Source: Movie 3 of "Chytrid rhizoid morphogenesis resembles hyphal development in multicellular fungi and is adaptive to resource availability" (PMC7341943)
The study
The authors use live confocal microscopy and neuron-tracing software to measure how the rhizoids (threadlike, anucleate feeding and attachment structures) of the single-celled aquatic chytrid Rhizoclosmatium globosum JEL800 develop, and to compare them with the hyphae of other fungi.

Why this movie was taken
It appears to be one of five replicate time series (Movies 1-5) that provide the basic description of rhizoid development; the caption says only "Movie 3". No inhibitor or starvation treatment is mentioned for this series; the exact medium is not given in the main text. Plasma membranes are labelled with FM 1-43, shown here in grey. The cell plan is a thallus (cell body) bearing rhizoids. Single panel: a 3D view of a confocal z-stack inside a bounding box, with x, y, z axes at lower left. The printed clock runs from 01:00 to 11:00, read as hours:minutes; 21 frames, so about 30 min apart. No scale bar is visible.

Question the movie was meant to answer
How do the size and branching of the rhizoid system of a single cell change over time, if at all?

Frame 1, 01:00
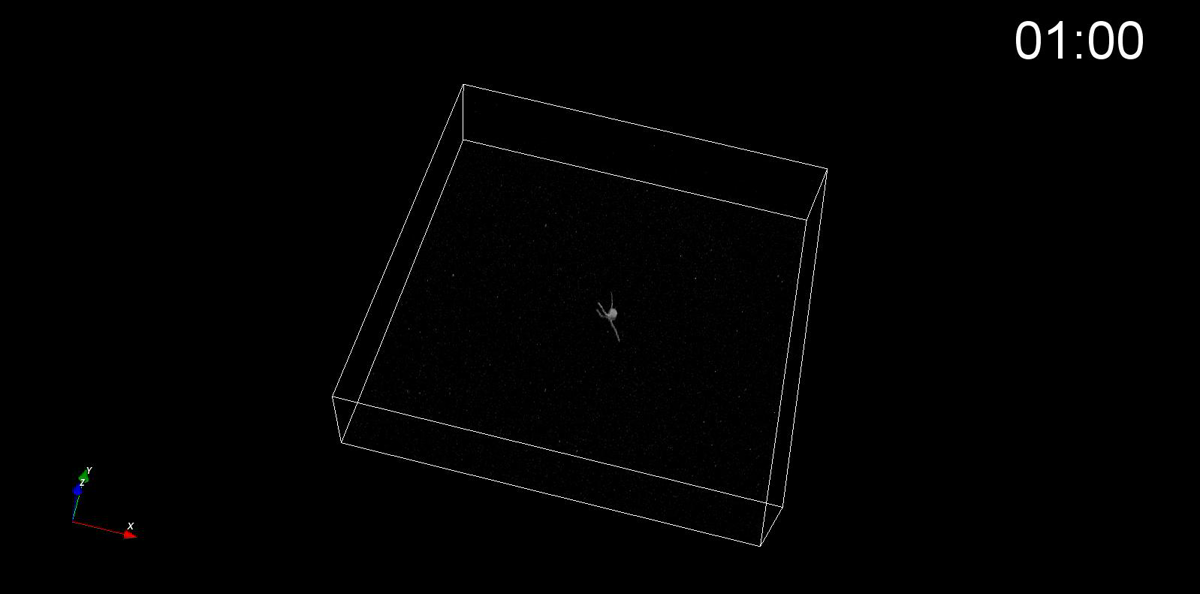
This is a single chytrid cell, a rounded thallus that feeds and anchors itself through threadlike rhizoids. In chytrids generally, a swimming zoospore settles, withdraws its flagellum, builds a wall and puts out a germ tube that becomes the rhizoid system. The nuclei stay in the thallus, which later becomes a sporangium, so the anucleate rhizoids must be supplied with membrane and wall material from the cell body. In hyphal fungi, vesicles delivered to the tips drive elongation, and rhizoids probably extend in a similar way. FM 1-43 marks the plasma membrane and can also enter by endocytosis, so the signal outlines the cell but does not show wall synthesis or nuclei. The series asks how one cell divides its growth between lengthening existing rhizoids and making new tips.

At 01:00 the cell has already germinated and polarised. Its small thallus carries about four rhizoid tips, all arising from the same side or base, which suggests a single origin that branched early, although the shared base is not resolved. The longest rhizoid is still only a few thallus diameters long and unbranched, and two shorter ones lie close together, probably sisters from a recent fork. Most of the surrounding space is still unexplored.

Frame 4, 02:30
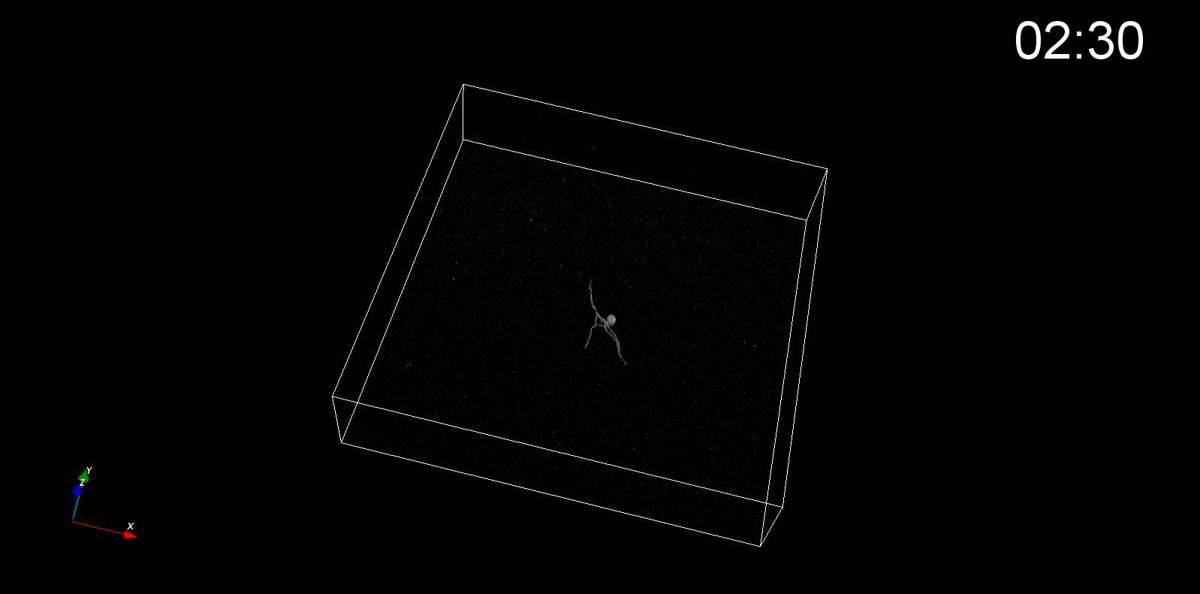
The cell is putting most of its visible growth into extending existing rhizoids, while the thallus stays about the same size. Three rhizoids lengthen markedly, with two reaching in opposite directions; a third, from the close-set pair, bends sharply away from the thallus and elongates mostly between 01:30 and 02:00. Its presumed sister remains short and is now hard to separate from a neighbouring rhizoid. This uneven growth suggests that tips differ in their supply of membrane and wall material, probably delivered by vesicles, although FM 1-43 cannot show that here.

The rhizoids now visibly converge beside the thallus, strengthening the case for a single branched origin. The longest one, earlier described as unbranched, now shows two closely parallel strands near its base: a branch, or a neighbour previously unresolved. Apparent cross-links could simply be overlaps in this 3D projection, so fusion cannot be inferred. The cell has extended its reach, with little clear gain in tip number.

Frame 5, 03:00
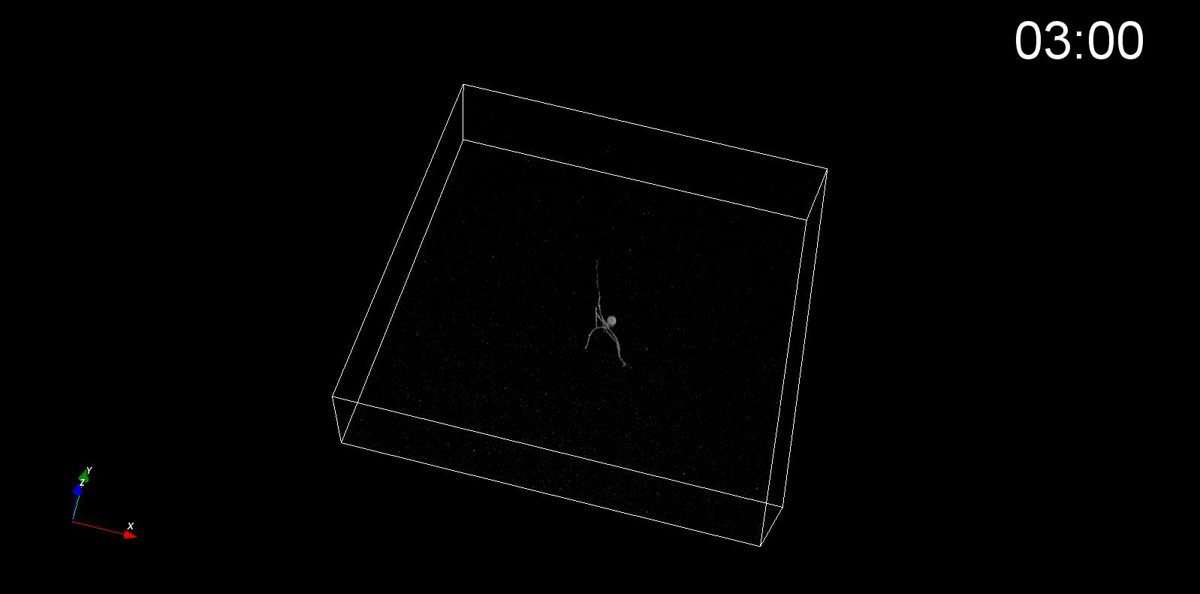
The cell is now putting most of its growth into one rhizoid. The long rhizoid opposite the main parallel pair gains roughly two thallus diameters in 30 minutes, while the bent rhizoid and the one on the far side of the thallus barely lengthen, and the thallus stays the same size. This suggests that tips draw unequally on a shared supply of membrane and wall material, though a pause in the others over one interval could be temporary.

The leading rhizoid has also straightened and swung sideways, so it is probably flexible and only loosely attached along its length. Its shift exposes a free-ended branch about two thallus diameters long, rising from the bend of its neighbour; its lower part was the apparent cross-link at 02:30. That link was therefore at least partly a young lateral branch crossing other threads, and fusion is not needed to explain it. The branch is not the bent rhizoid's short sister, which still runs separately from the shared base and ends where it did at 02:00, so that tip has probably stopped growing.

The far rhizoid's tip now looks kinked and slightly widened, which could mean turning or an early fork; neither is resolved yet.

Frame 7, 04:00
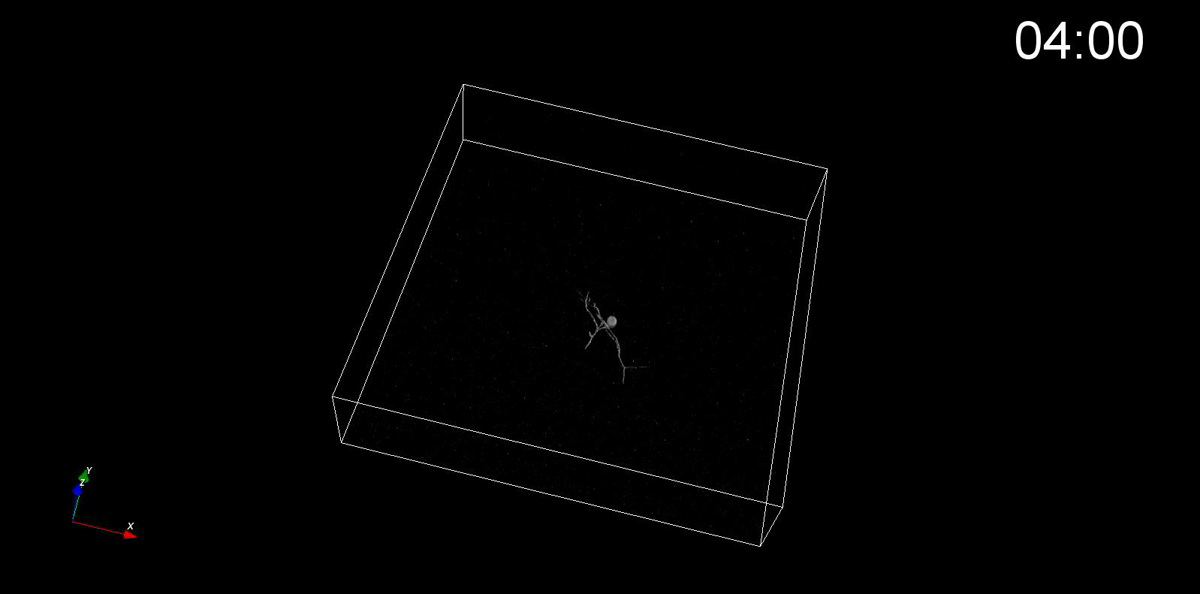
The cell is now adding tips as well as length. The far rhizoid's kinked, swollen end resolves into a true fork, and its two arms grow out of step: by 03:30 one faint arm already reaches about two thallus diameters while the other is a mere nub; by 04:00 the first has gained little and the second has added about one diameter. Since both arms arise at the former tip, the growth zone probably split in two, as in apical branching of hyphae. The bent rhizoid gains a small spur behind its tip, probably a new lateral branch, so the cell may branch both ways. The branch from its bend has swung outward and now looks about twice as long, with a possible fork at its end.

The formerly longest rhizoid looks much shorter and fainter. True retraction of a probably walled thread seems unlikely; bending in depth or weak signal could explain it, and a dotted trace does run on beyond its visible end. Part of its 03:00 "growth" may also have been straightening. The thallus is almost unchanged in size, so visible expansion remains in the rhizoids.

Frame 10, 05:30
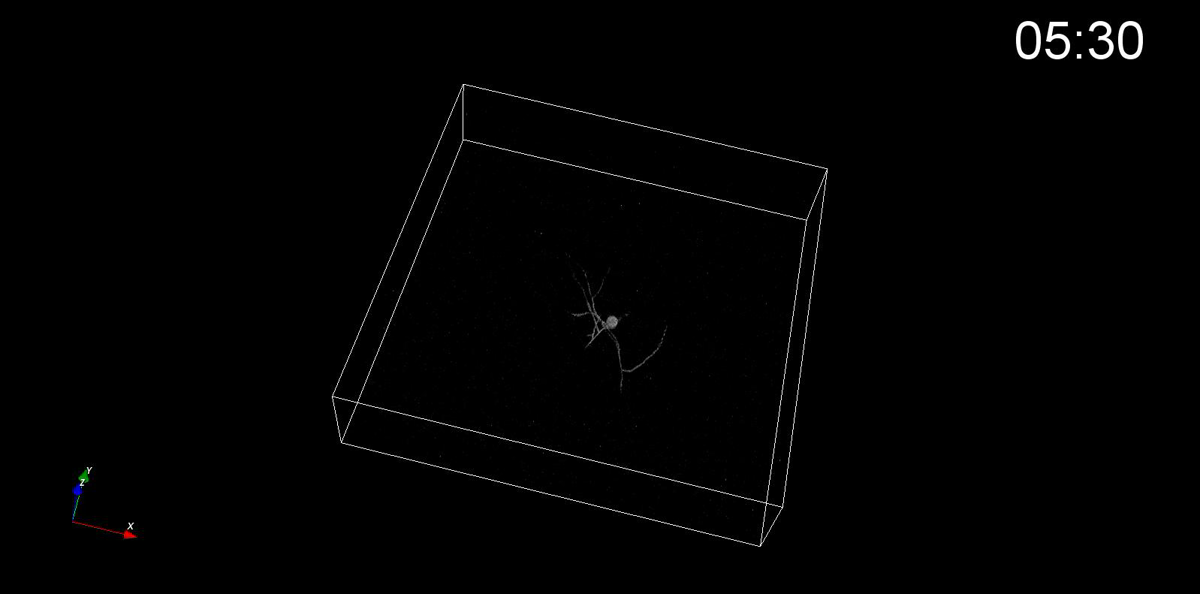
The cell is now building a branched system by extending some tips and adding others, but sister tips do not share growth equally. At the far fork, one arm goes from about two thallus diameters to between five and six, with its largest gain after 05:00, and curves round toward the thallus side; its sister gains only a little. Since both arms share one parent, supply through that parent cannot alone explain the gap, so the tips themselves probably differ in how much membrane and wall material they capture.

On the opposite side, a sideways branch becomes clear by 04:30 and a further fork by 05:00, leaving several thin, diverging tips. The bent rhizoid's main tip stays stalled, while the spur behind it grows to over one thallus diameter by 05:00. The branch from its bend now appears to run on into a long faint thread, so that thread is probably this branch lengthening rather than the old leader returning; where the leader's far end went remains unclear.

The thallus looks slightly larger, its first hint of growth. A short thread beyond it at 05:30 could be a second origin or a rhizoid passing behind.

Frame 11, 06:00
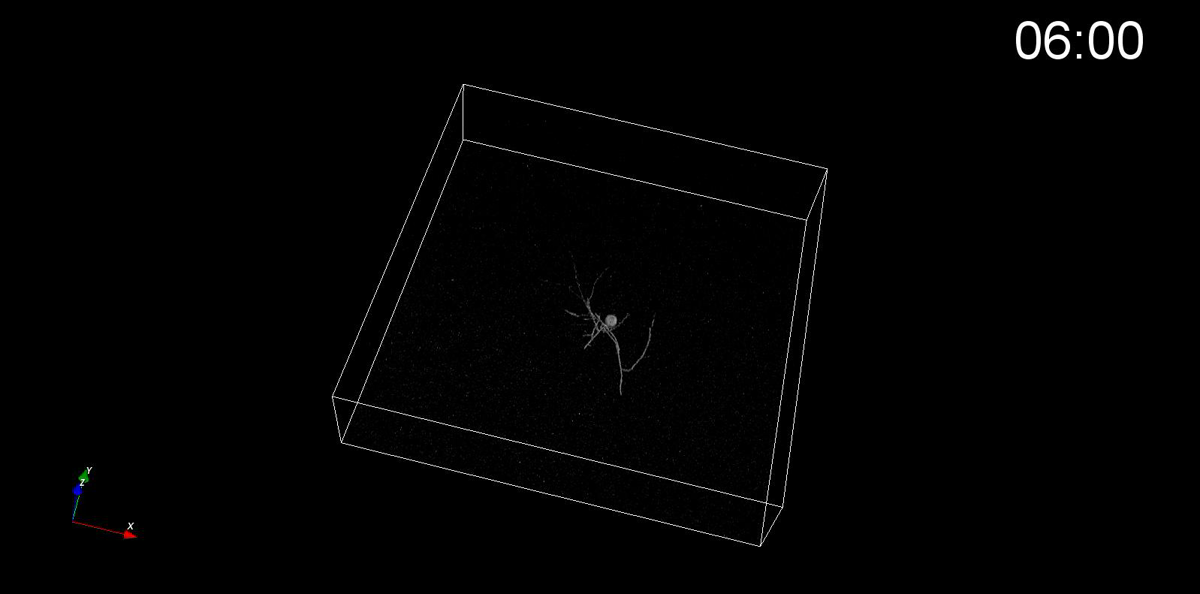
The cell is now filling in the rhizoid system close to the thallus, while its fast outer arm slows. The long arm of the far fork mainly swings inward toward the thallus and gains little length, so its earlier lead over its sister was probably a burst rather than a fixed advantage. The sister also lengthens only slightly. The swing suggests that this arm is flexible and still loosely attached.

On the opposite side, the sideways branch extends modestly and more short side threads appear near the base. The bent rhizoid's main tip remains stalled. The spur behind it persists, and a second small spur, already present at 05:30, is slightly longer, which would fit lateral branching behind a resting tip. Background speckle has also risen, so some apparent new branches may simply be easier to detect. Beside the thallus, a short stub ends exactly where the bent rhizoid's sister ended at 02:00, so this is probably the same arrested tip coming clear of the overlap.

The thread beyond the thallus can now be followed past its edge toward the shared base, which weakens the second-origin idea raised at 05:30. The thallus itself shows no clear further enlargement.

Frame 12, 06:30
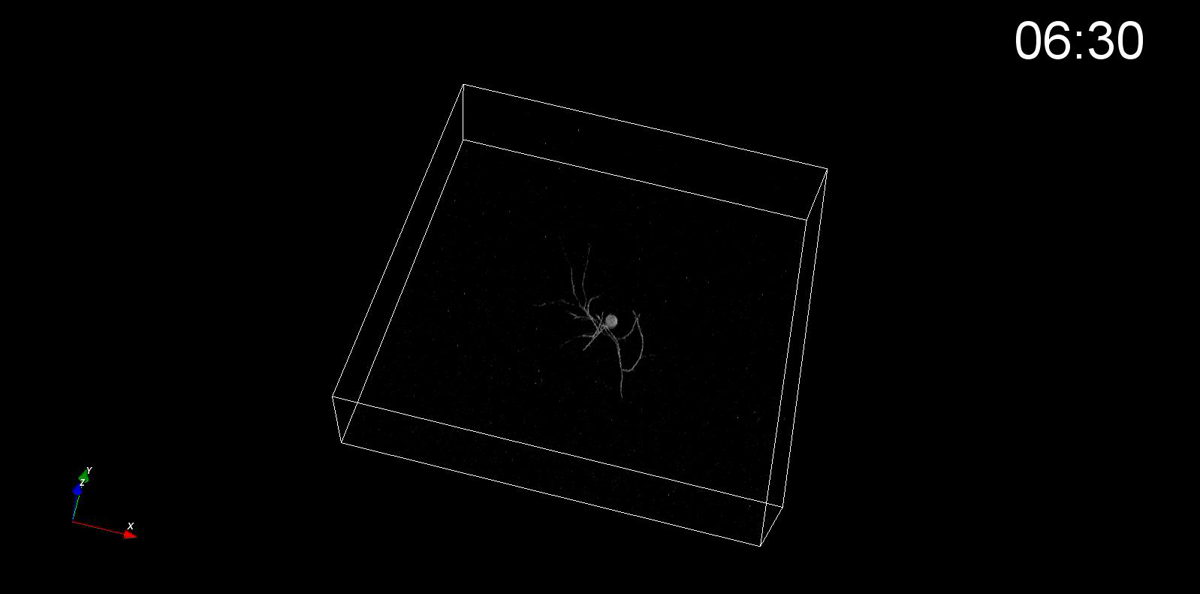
The cell is now growing on many fronts, mostly from side branches near the thallus, while older tips hold back. The bent rhizoid's second, smaller spur lengthens by nearly two thallus diameters as that rhizoid's main tip stays stalled. This suggests growth has shifted to lateral tips, as can happen in hyphae when a leading tip loses dominance. On the opposite side, two upright threads diverge, one clearly longer, and a short hooked branch near their base looks new. Background speckle has fallen, so noise is unlikely to explain these gains, although sharper signal may reveal threads that were already there.

The thread beyond the thallus is clearly longer and can now be followed as far as the inner part of the far rhizoid, either arising there or crossing it on the way to the shared base. Both readings further weaken the second-origin idea. Its end crosses the far fork's long arm, which has swung further inward; this may be overlap in depth, so fusion cannot be claimed. The thallus shows no clear enlargement over this half hour.

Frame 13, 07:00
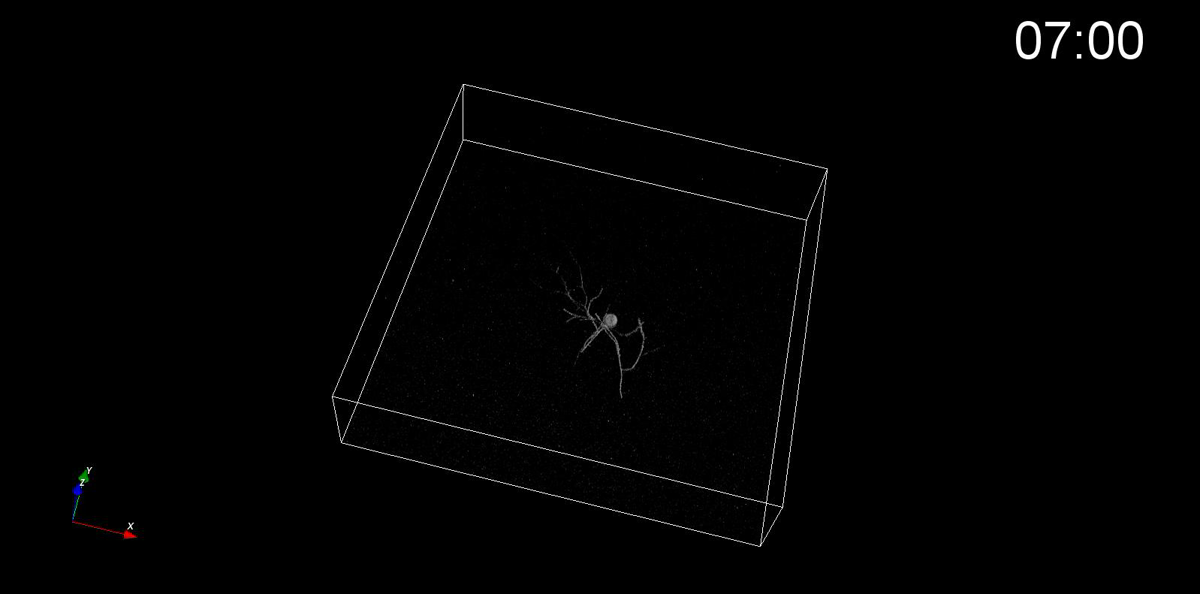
The cell is still adding growth through young side branches near the thallus, while its older tips stay idle. The hooked branch lengthens and straightens, and the small lateral branch below it now ends in a clear fork, so recently formed branches can soon branch again. In contrast, the short arm of the far fork and the bent rhizoid's main tip show no gain. The long arm seems to gain a faint lateral thread on its outer side, only hinted at by 06:30. It is fragmented and speckle has risen again, so it is a probable new branch rather than a certain one.

The upright threads have shifted sideways and look shorter, while a thread, probably the bent rhizoid's lengthening spur, now lies almost against its parent, with a faint end running about one thallus diameter beyond the parent's resting tip. This is probably thin rhizoids swinging or tilting in depth, not retraction, though it makes individual threads hard to match. The thread beyond the thallus now passes clear of the far rhizoid toward the base, so it is more likely a separate rhizoid than a lateral branch of it. The thallus again looks slightly larger, so the cell body is probably growing alongside its rhizoids.

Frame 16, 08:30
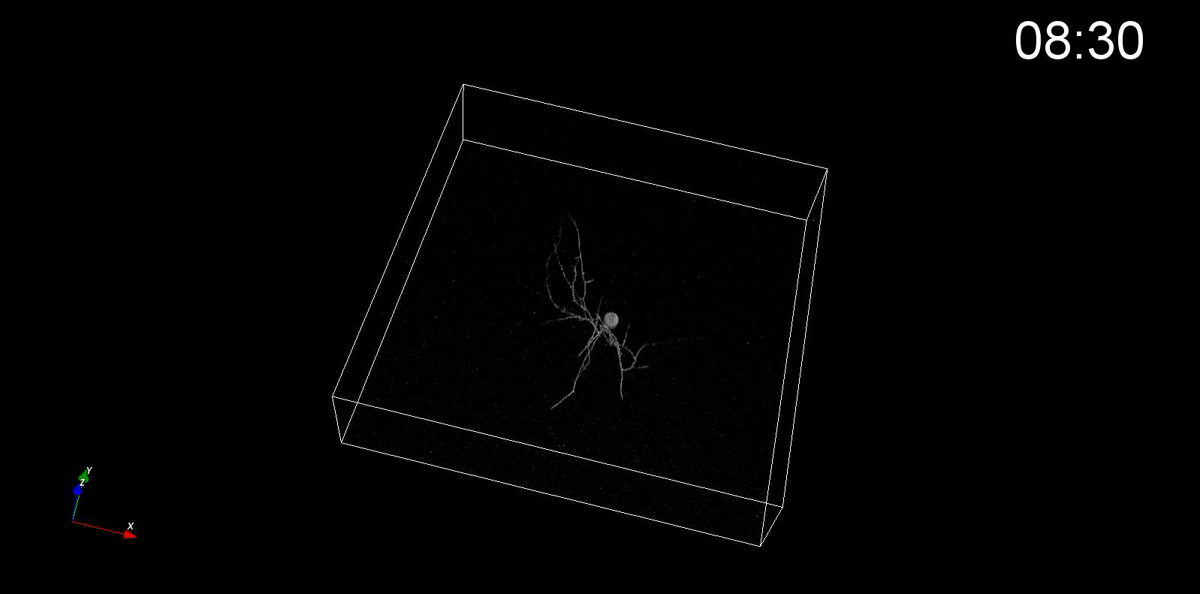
The cell is now extending its reach quickly while still adding tips. The thread lying against the bent rhizoid gains roughly two thallus diameters by 07:30, then slows to well under one per half hour. By 08:00 it has swung clear, and the bent rhizoid's own tip still ends where it did, so the old tip remains stalled and the advance belongs to a neighbouring thread, probably its spur. This thread turns at a sharp kink that then stays put while only the part beyond it lengthens, good evidence that new surface is added at or near the tip, as in hyphae.

On the opposite side, the upright threads reach well beyond their 07:00 length, supporting tilt rather than retraction earlier. One carries a small spur from 08:00, probably a lateral branch. The faint outer thread on the far fork's long arm persists and is now much longer, so it is probably a real branch. That arm's curve collapses by 08:30, probably by swinging, which makes its tip hard to follow.

The short far arm remains stalled. The thallus gains about a fifth in diameter over these 90 minutes, roughly 70% in volume if it is spherical, so the cell is now investing in its body as well as its rhizoids.

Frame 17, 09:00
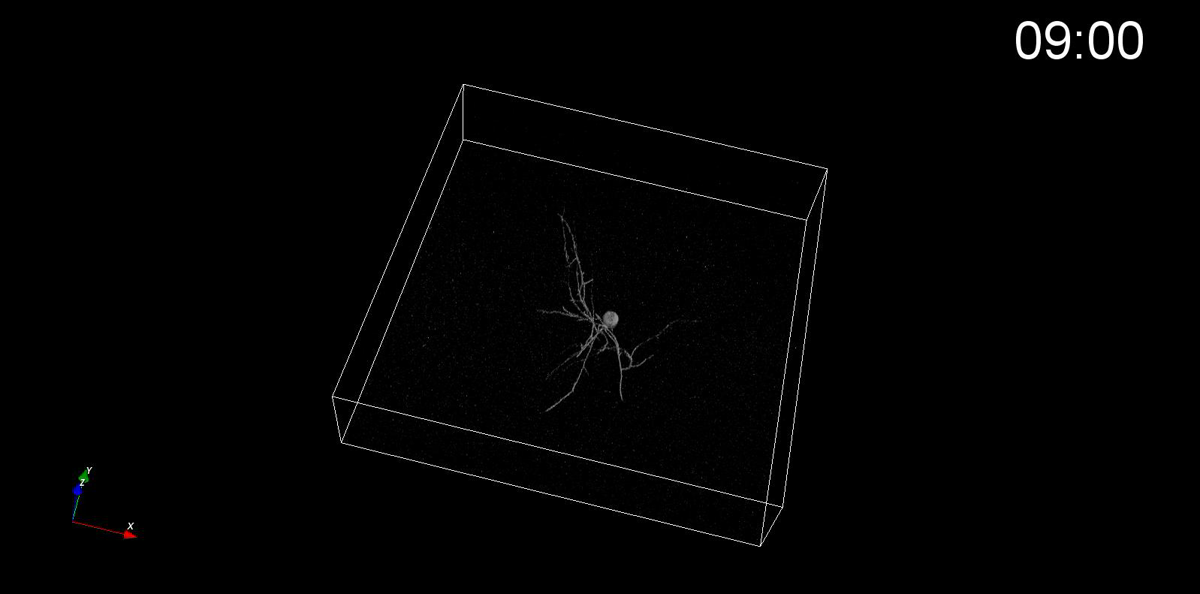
The cell is still growing, but more slowly and selectively, and much of this interval's change is rhizoids moving rather than lengthening. The kinked rhizoid gains only about a third of a thallus diameter beyond its fixed kink, continuing its slowdown and again pointing to growth at or near the tip. A shorter branch on the far fork's long arm also appears longer as it lifts, while the short far arm stays stalled.

The bowed threads opposite have drawn in beside the main upright rhizoid, whose tip shifts without clearly extending, and the far outer thread bends upward. Long, thin rhizoids are therefore probably loosely attached and moved by fluid, whereas the kinked rhizoid may be better anchored. The thread beyond the thallus is no longer distinct, more likely through swinging than loss.

A faint thread now runs alongside the kinked rhizoid, which also bears a small spur. Either could be new growth or a strand newly separated from the tangle. Any thallus enlargement is marginal.

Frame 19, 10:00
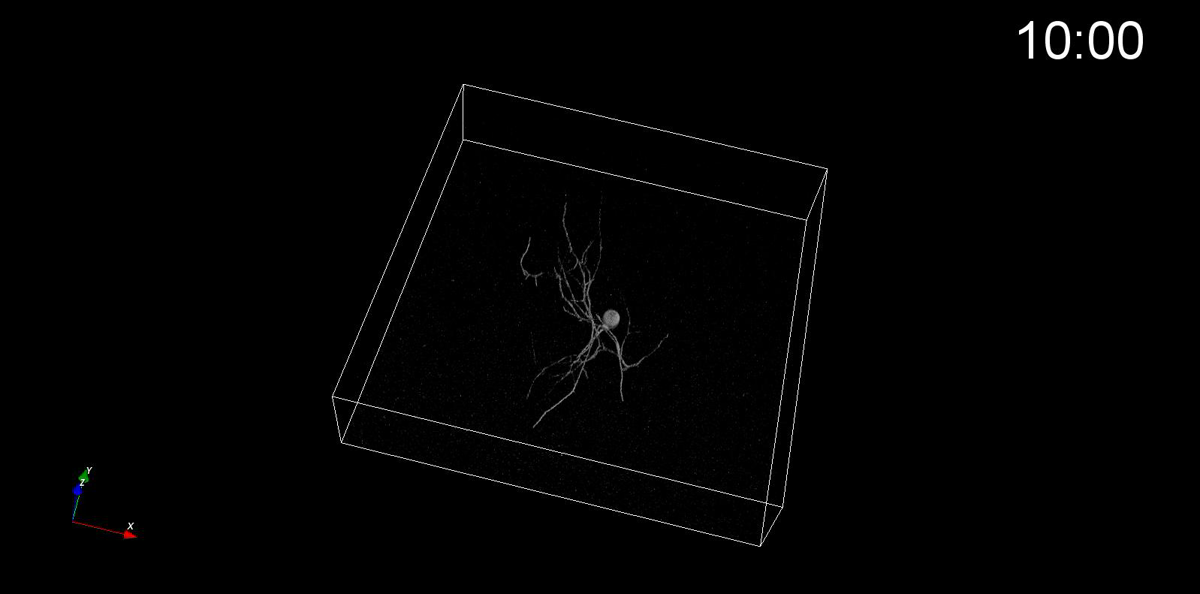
The cell is still lengthening selected tips and showing more fine branches, so the system is becoming denser as well as wider. The kinked rhizoid gains just over one thallus diameter, about equally in each half hour, with its kink fixed. The slowdown noted at 09:00 was therefore temporary, and tip-localised growth is again supported. The shorter branch on the far fork's long arm gains a similar length, while the neighbouring stalled arm does not move, so nearby tips remain independently active.

On the opposite side, the drawn-in threads fan out, side branches swing upward and a second long, faint upright thread appears. Some are probably new growth, others separated from overlap. A curved piece with short spurs looks detached, but a faint arc was already there at 09:30, so it is probably a branch joined through a dim or out-of-volume stretch.

The far outer thread swings in behind the thallus. The thallus itself gains about a tenth in diameter over the hour, roughly a third in volume if it is spherical, so the cell body keeps growing while the rhizoids extend.

